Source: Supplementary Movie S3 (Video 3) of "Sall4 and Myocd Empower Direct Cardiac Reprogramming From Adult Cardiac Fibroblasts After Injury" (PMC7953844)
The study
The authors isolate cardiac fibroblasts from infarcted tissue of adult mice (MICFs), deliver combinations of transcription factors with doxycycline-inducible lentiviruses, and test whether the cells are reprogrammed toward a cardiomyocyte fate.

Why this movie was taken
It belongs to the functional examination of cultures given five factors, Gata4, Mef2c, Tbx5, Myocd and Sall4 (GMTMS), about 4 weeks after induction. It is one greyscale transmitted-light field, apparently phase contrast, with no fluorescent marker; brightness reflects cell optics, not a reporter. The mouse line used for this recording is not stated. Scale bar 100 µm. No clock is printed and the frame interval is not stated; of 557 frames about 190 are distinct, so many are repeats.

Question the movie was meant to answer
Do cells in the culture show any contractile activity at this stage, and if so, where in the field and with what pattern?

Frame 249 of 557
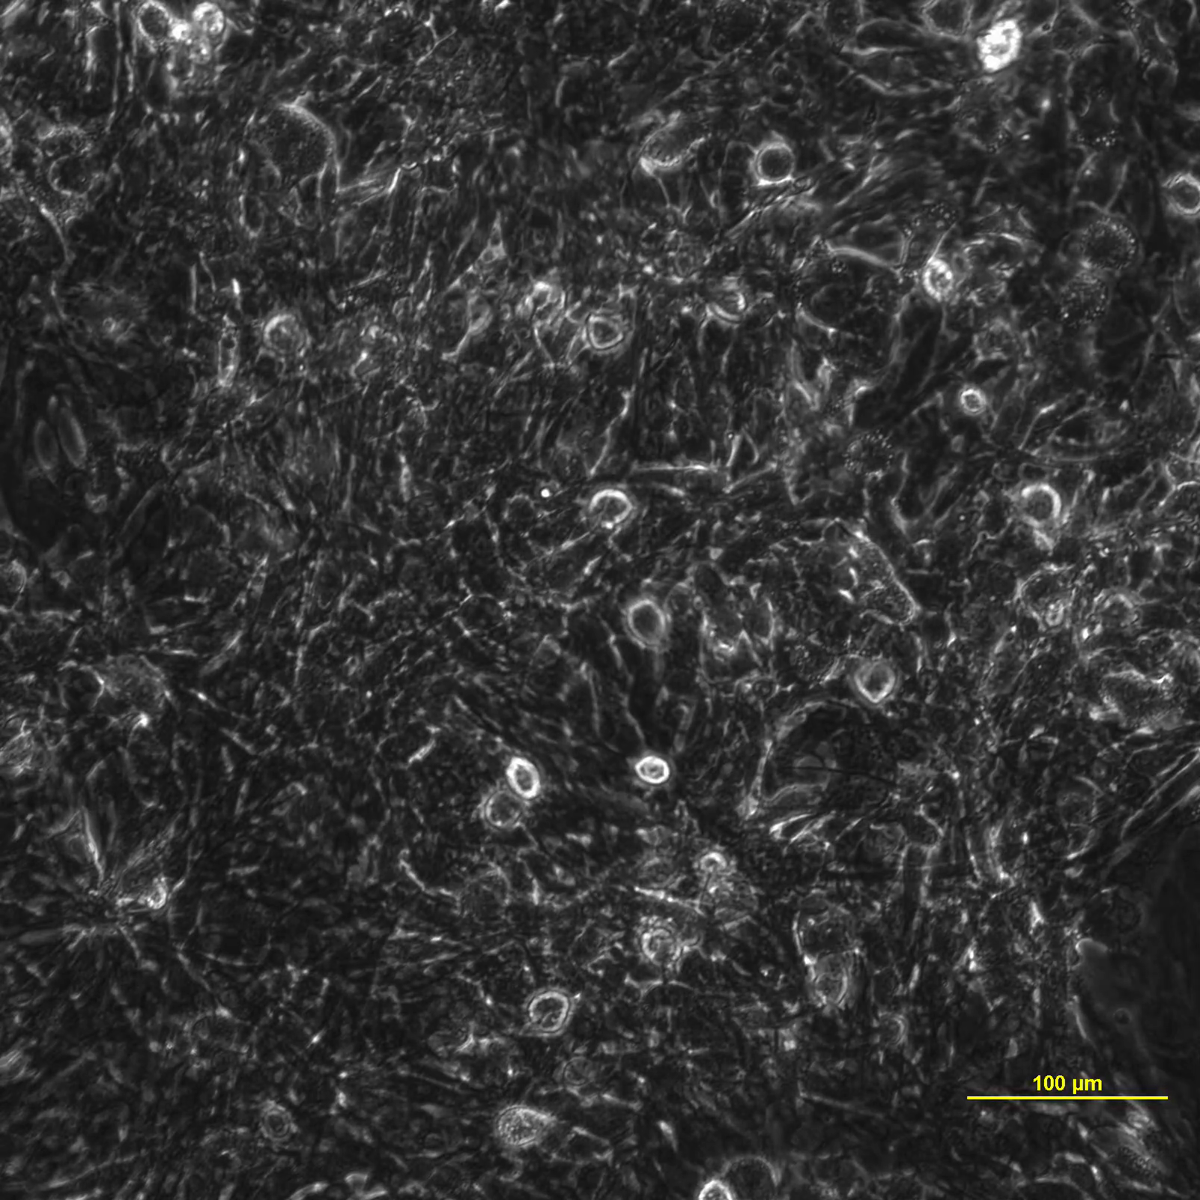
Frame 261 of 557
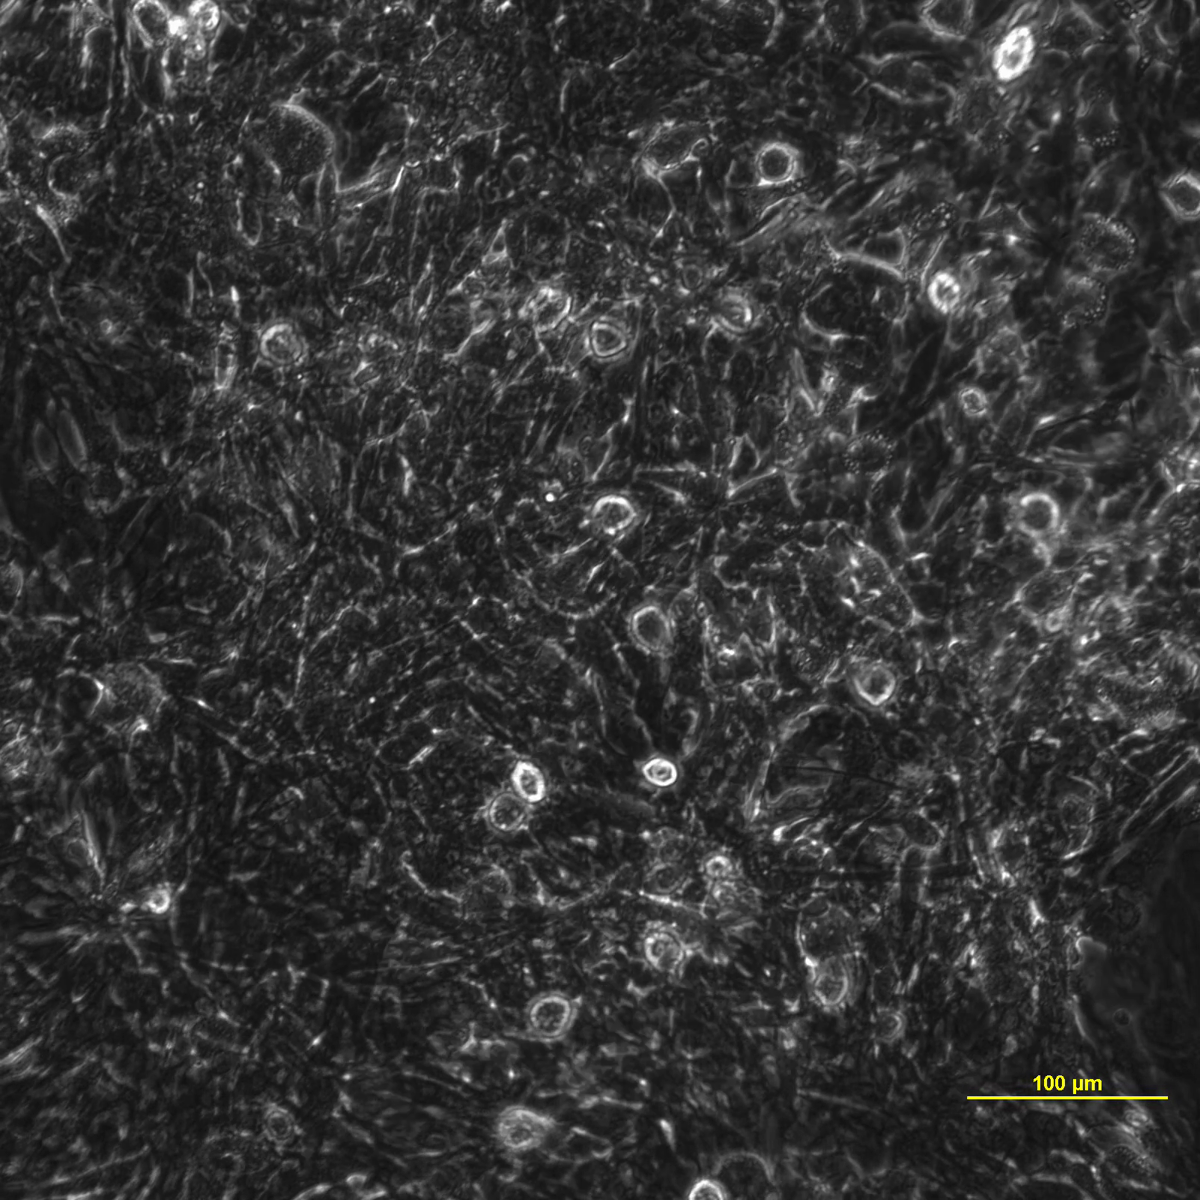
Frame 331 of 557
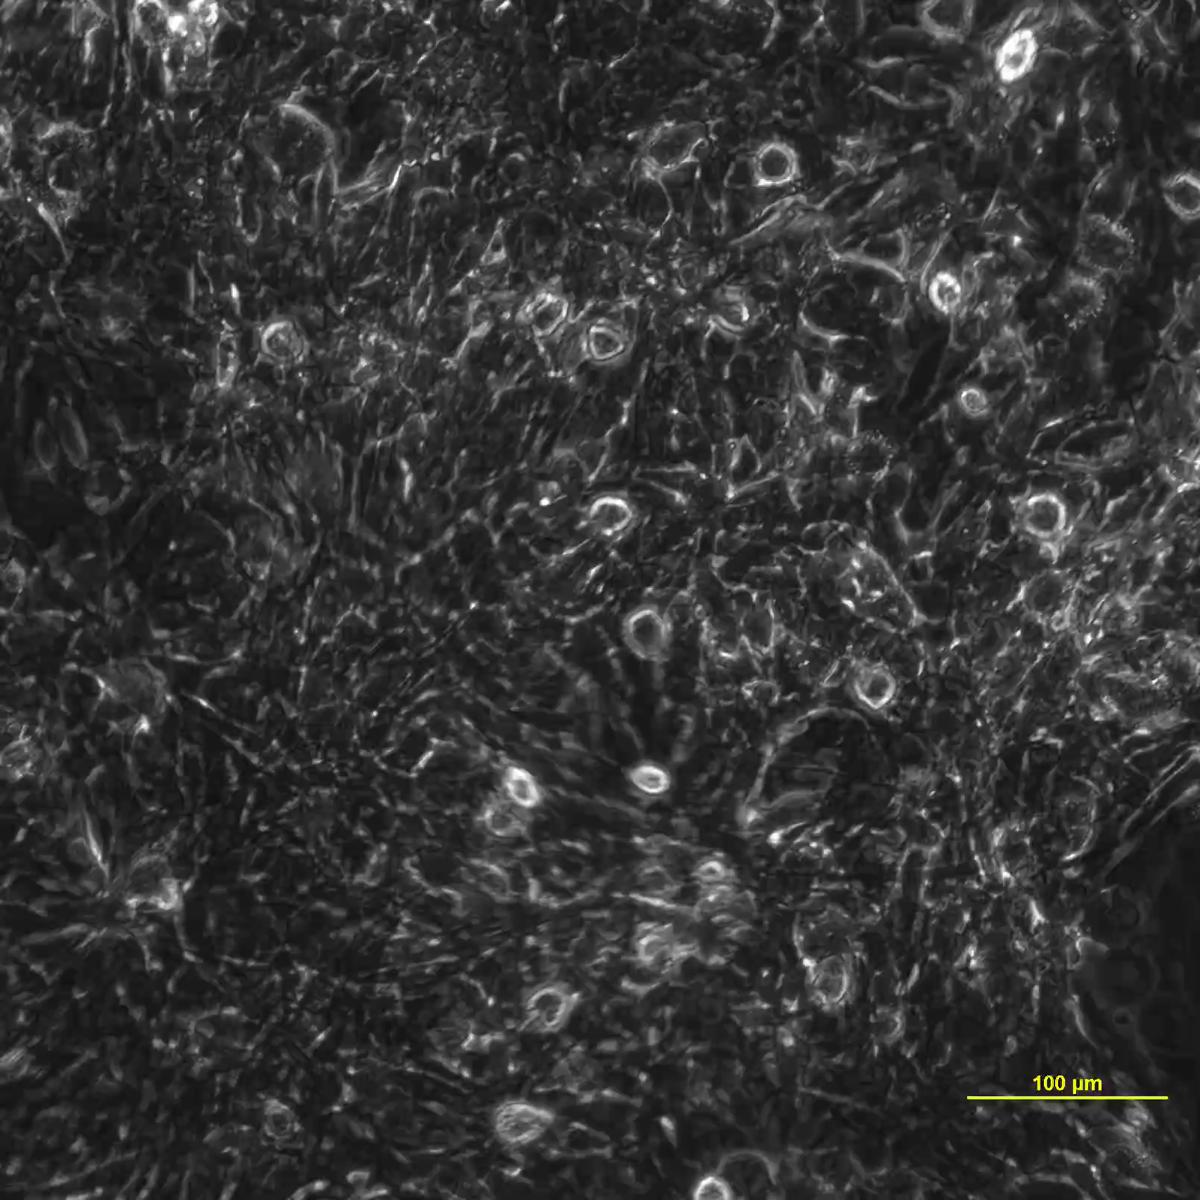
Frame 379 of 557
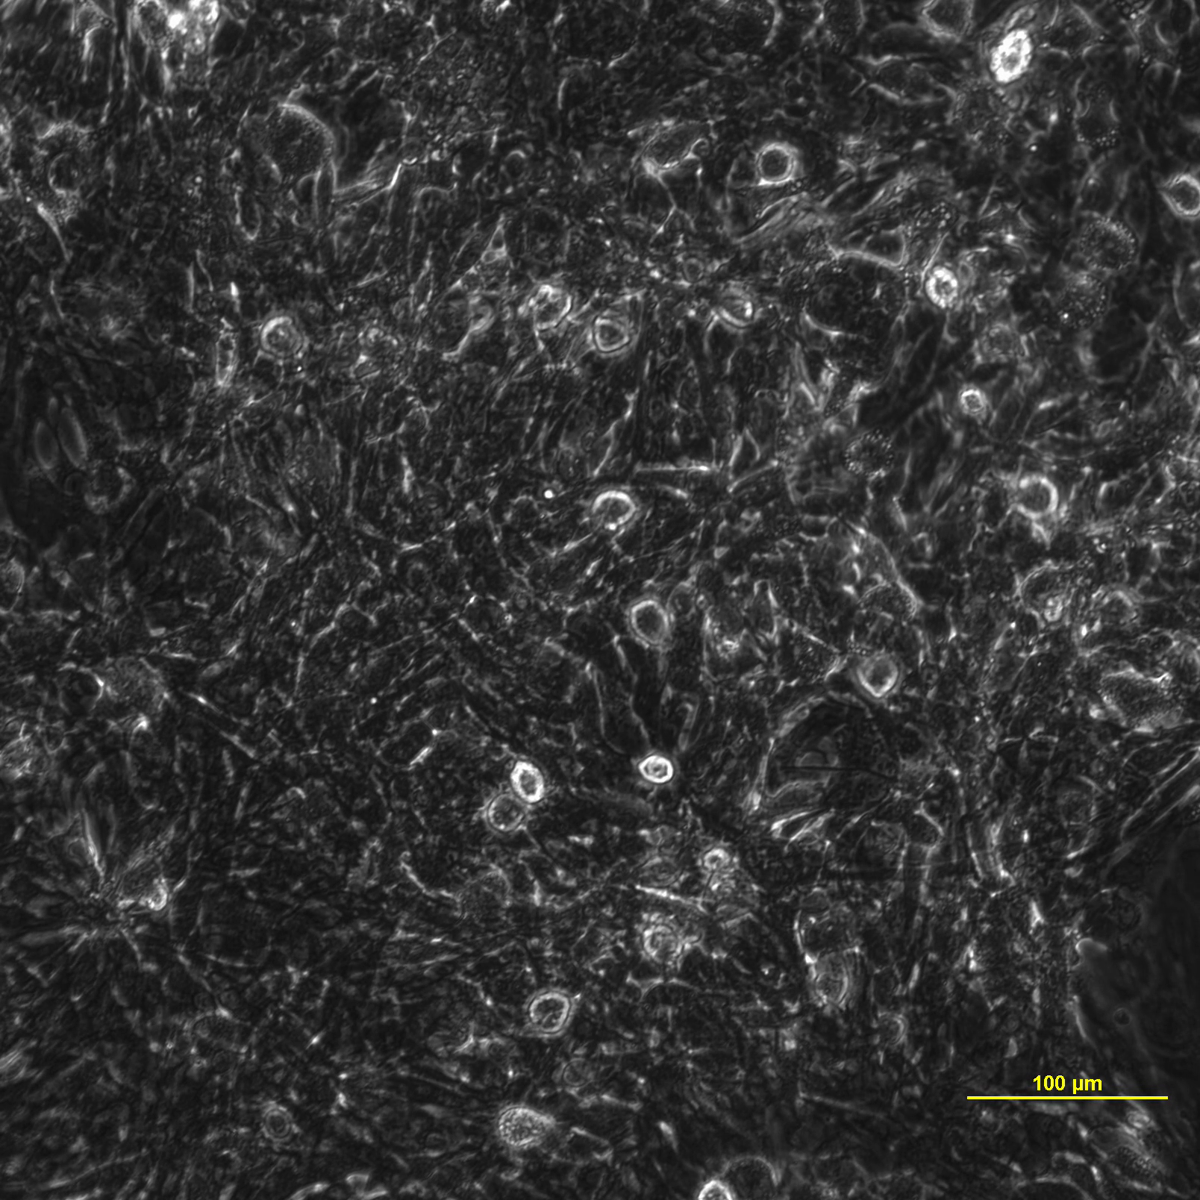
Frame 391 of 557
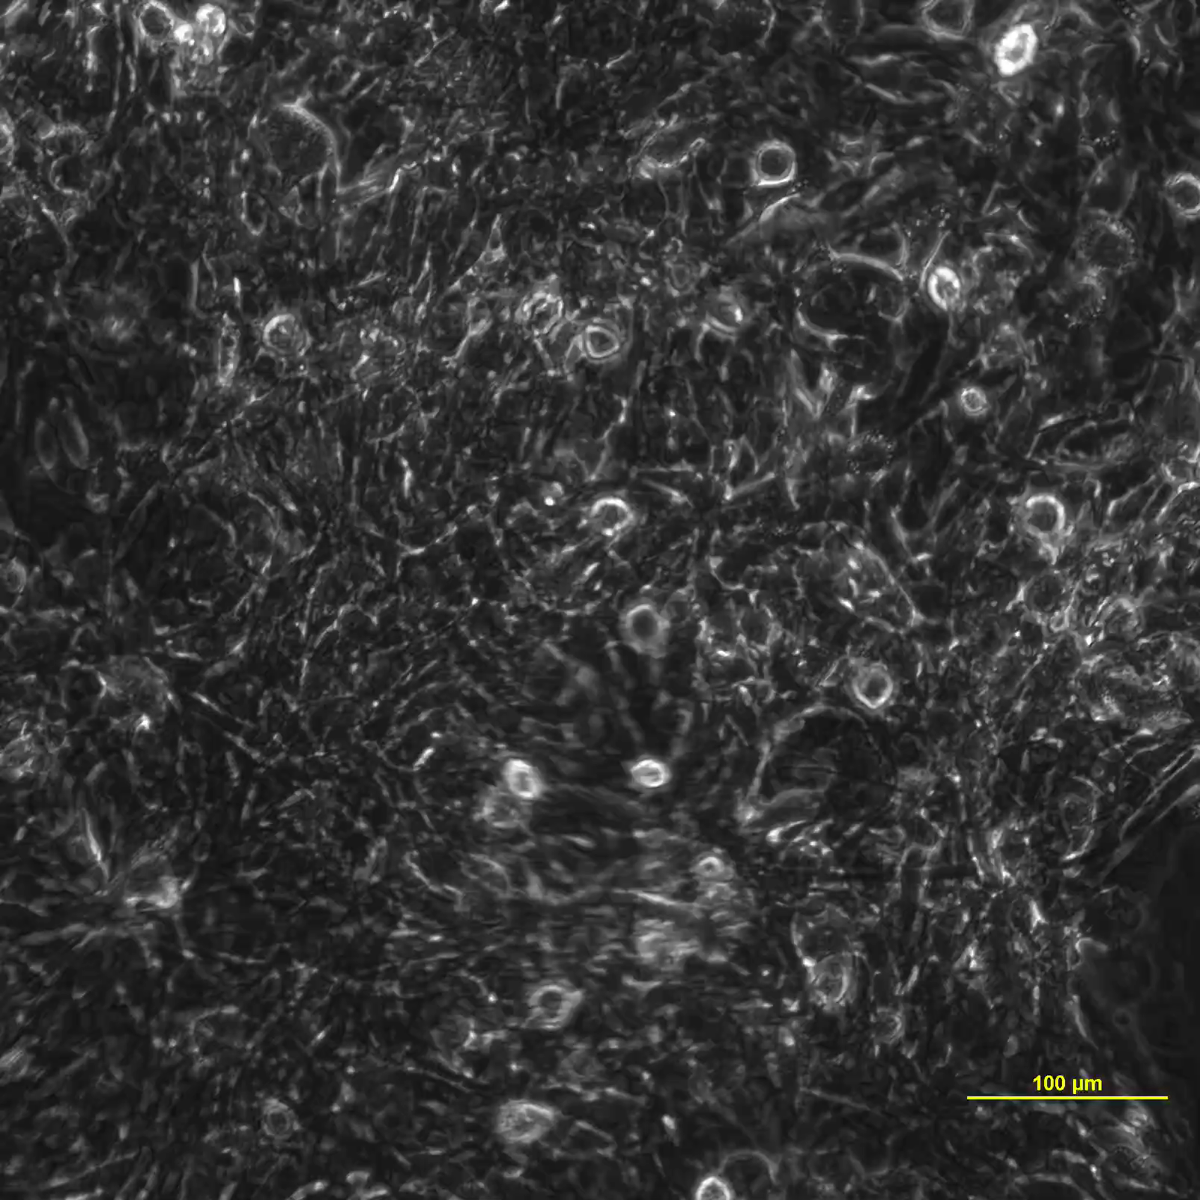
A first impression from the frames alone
Upper-left to lower-left delay lengthens, one response drops out, then the delay resets: a Wenckebach-like pattern or a phase slip. Onset frames in the notes: upper left 11, 94, 159, 223, 279, 344, 381, 446-455, 511; lower left 20, 103, 168, 251, 325, 390, 474, 557. Pairing 390 with the nearest preceding upper-left event (381) gives delays of about 9, 9, 9, 28, 46, none (344), 9, 19-28, 46 frames. The delay holds, grows, loses one response, resets and grows again. This accounts for the nine-against-eight count in the summary. In cardiac tissue, rate-dependent delay ending in a dropped beat marks conduction through a marginal junction. Two weakly coupled oscillators, the upper left faster on average, would slip in a similar way. The pairing is my inference, and only about one and a half cycles are available.

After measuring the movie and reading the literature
Beating sheet switches from plain sweeps to detours
In one dish of heart-like cells made from scar fibroblasts, three of nine beats reached the lower left by travelling the long way round clockwise, which accounts for the longest delays seen there, and one beat died out.

What cannot be settled first: cause was not tested. There is no pacing, voltage or cut, and the drop occurs once, in one culture. Video 4 speaks against rate as the sole cause.

The movie shows a sheet of heart-like cells made from fibroblasts of infarcted mouse hearts. The first reader saw the lower left contract progressively later than the upper left, miss a beat, then recover, and proposed a Wenckebach-like junction or two slipping oscillators.

The timing trend is real but coarse. The file contains about 61 real images, one every 9.26 frames. Local shortening, measured by optical flow, occurs nine times in the upper left and eight in the lower left. The delay runs 0.1, -0.1, 0.3, 1.7, 3.9, 5.1 images, then a lost beat, then 1.3 and 4.1.

Maps of shortening explain the long delays. In three of nine beats contraction enters along the left edge, so upper and lower left move together. Two are intermediate. In three (288, 344, 520) the lower left is reached clockwise through top, right and lower centre. The beat the reader called dropped (344) takes this route and arrives at 390. The lost one is the next, which shortens the upper left just as the earlier wave reaches the lower left; the upper right misses it too. A rotation index exceeds shuffled sectors for frames 270-409, a window chosen after seeing the maps.

Rate may matter. The three detours follow intervals of 5.8-6.1 images, the lost beat 5.0, direct and intermediate beats 7.0-9.1. Delay to the upper right rises as the interval falls (rho -0.93, seven beats), a slope just beyond the timing-jitter null. But the onward delay from upper right to lower left is not significant (p 0.094).

Video 4 is the same field in red fluorescence: motion maps correlate at 0.68, against 0.04 for Video 5. There the clockwise order recurs in eight of eight cycles, one by a hair, without loss, even after intervals of 7.5, 9.0 and 9.3 images. So interval alone does not set the route. Video 5 has waves without net rotation. Videos 1, 2 and 6 were not mapped.

A closed loop is not shown. Return times to the upper left scatter from 1.0 to 8.3 images here, and once the upper left fires first. An independent lower-left oscillator is unlikely because late beats arrive as a front, though a coupled pair was not simulated.

The paper reports only strong beating. Spontaneous re-entry is known in neonatal rat sheets (PMC4452796); I found no propagation map of directly reprogrammed cells. Fast voltage imaging of a wider field with stepped pacing would decide.

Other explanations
1. Wenckebach conduction at one UL-LL junction, about 0.15: delay trend, loss after the shortest interval and shorter delay afterwards fit. Against: source rate is not constant, the longest delays follow a visible longer path, the loss also hits UR, and LL's interval across the loss (9.1) hardly exceeds its others (7.1-9.0).
2. Two weakly coupled oscillators slipping, about 0.1: LL is fairly regular, so delay plus recovery is nearly constant by arithmetic and delay-recovery plots cannot exclude it. Against: LL at 325, 390, 557 arrives as a continuous front (3 of 3). An independent LL gave as strong a correlation in 1.7% of simulations, but only one parameter setting was run and a coupled pair was not simulated.
3. Closed re-entrant loop, about 0.2 in this movie: LL-to-next-UL-corner times are scattered, 1.0-8.3 samples, and UL at 381 fires one sample before LL, against it. Video 4 gives 2.1-5.0, compatible but not proof; the return leg would lie at or beyond the left edge.
4. Artefact (aliasing, repeated images, tugging), about 0.05: precision is about one sample and unseen faster beats are not fully excluded; relaxation spans several samples and the lost beat shortens actively.

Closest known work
Nearest opened: PMC4452796, spontaneous re-entry in neonatal rat cardiomyocyte monolayers, calcium mapped, stable 255 ms period, core about 0.31 mm2, also phase-contrast video. Same: spontaneous circulating activity in a cultured sheet. Differs: primary cells, fast stable rotor, no dropped beat or route switch in the passages read. PMC5644204 (opened): progenitor/neonatal myocyte co-cultures, regional conduction slowing that favours re-entry; different cells, electrode mapping. Abstracts only: PMC6610482, PMC3564921, PMC6800441 and PMC4579788. What is left as new: a mapped route change and a lost beat in directly reprogrammed cells, in one field. No such map was found in the openly licensed titles and abstracts searched, which is a limited search.

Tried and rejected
Reader's pairing of 390 with 381 and none with 344: rejected by following the front. Passive tugging for the 381-390 UL event: rejected, divergence is negative. Delay against recovery as a Wenckebach test: near-tautological when LL is regular; source interval used instead. Against my own reading: Video 4 detours after long intervals (7.5, 9.0, 9.3); UR->LL delay does not reach significance (p 0.094); Video 4 correlations are weak (UL->UR p 0.094, UL->LL p 0.052) and open to repeated images and UL timing error; LL-to-UL return times are scattered in the main movie; no second full cycle; the UL->UR slope only just passes a null that assumed timing error of half a sample. Not run: pacing, voltage or calcium mapping, a cut, coupled-oscillator simulation, flow maps of Videos 1, 2, 6. Speeds are not given because the real frame interval is unknown. A first loading script returned nothing and was replaced.

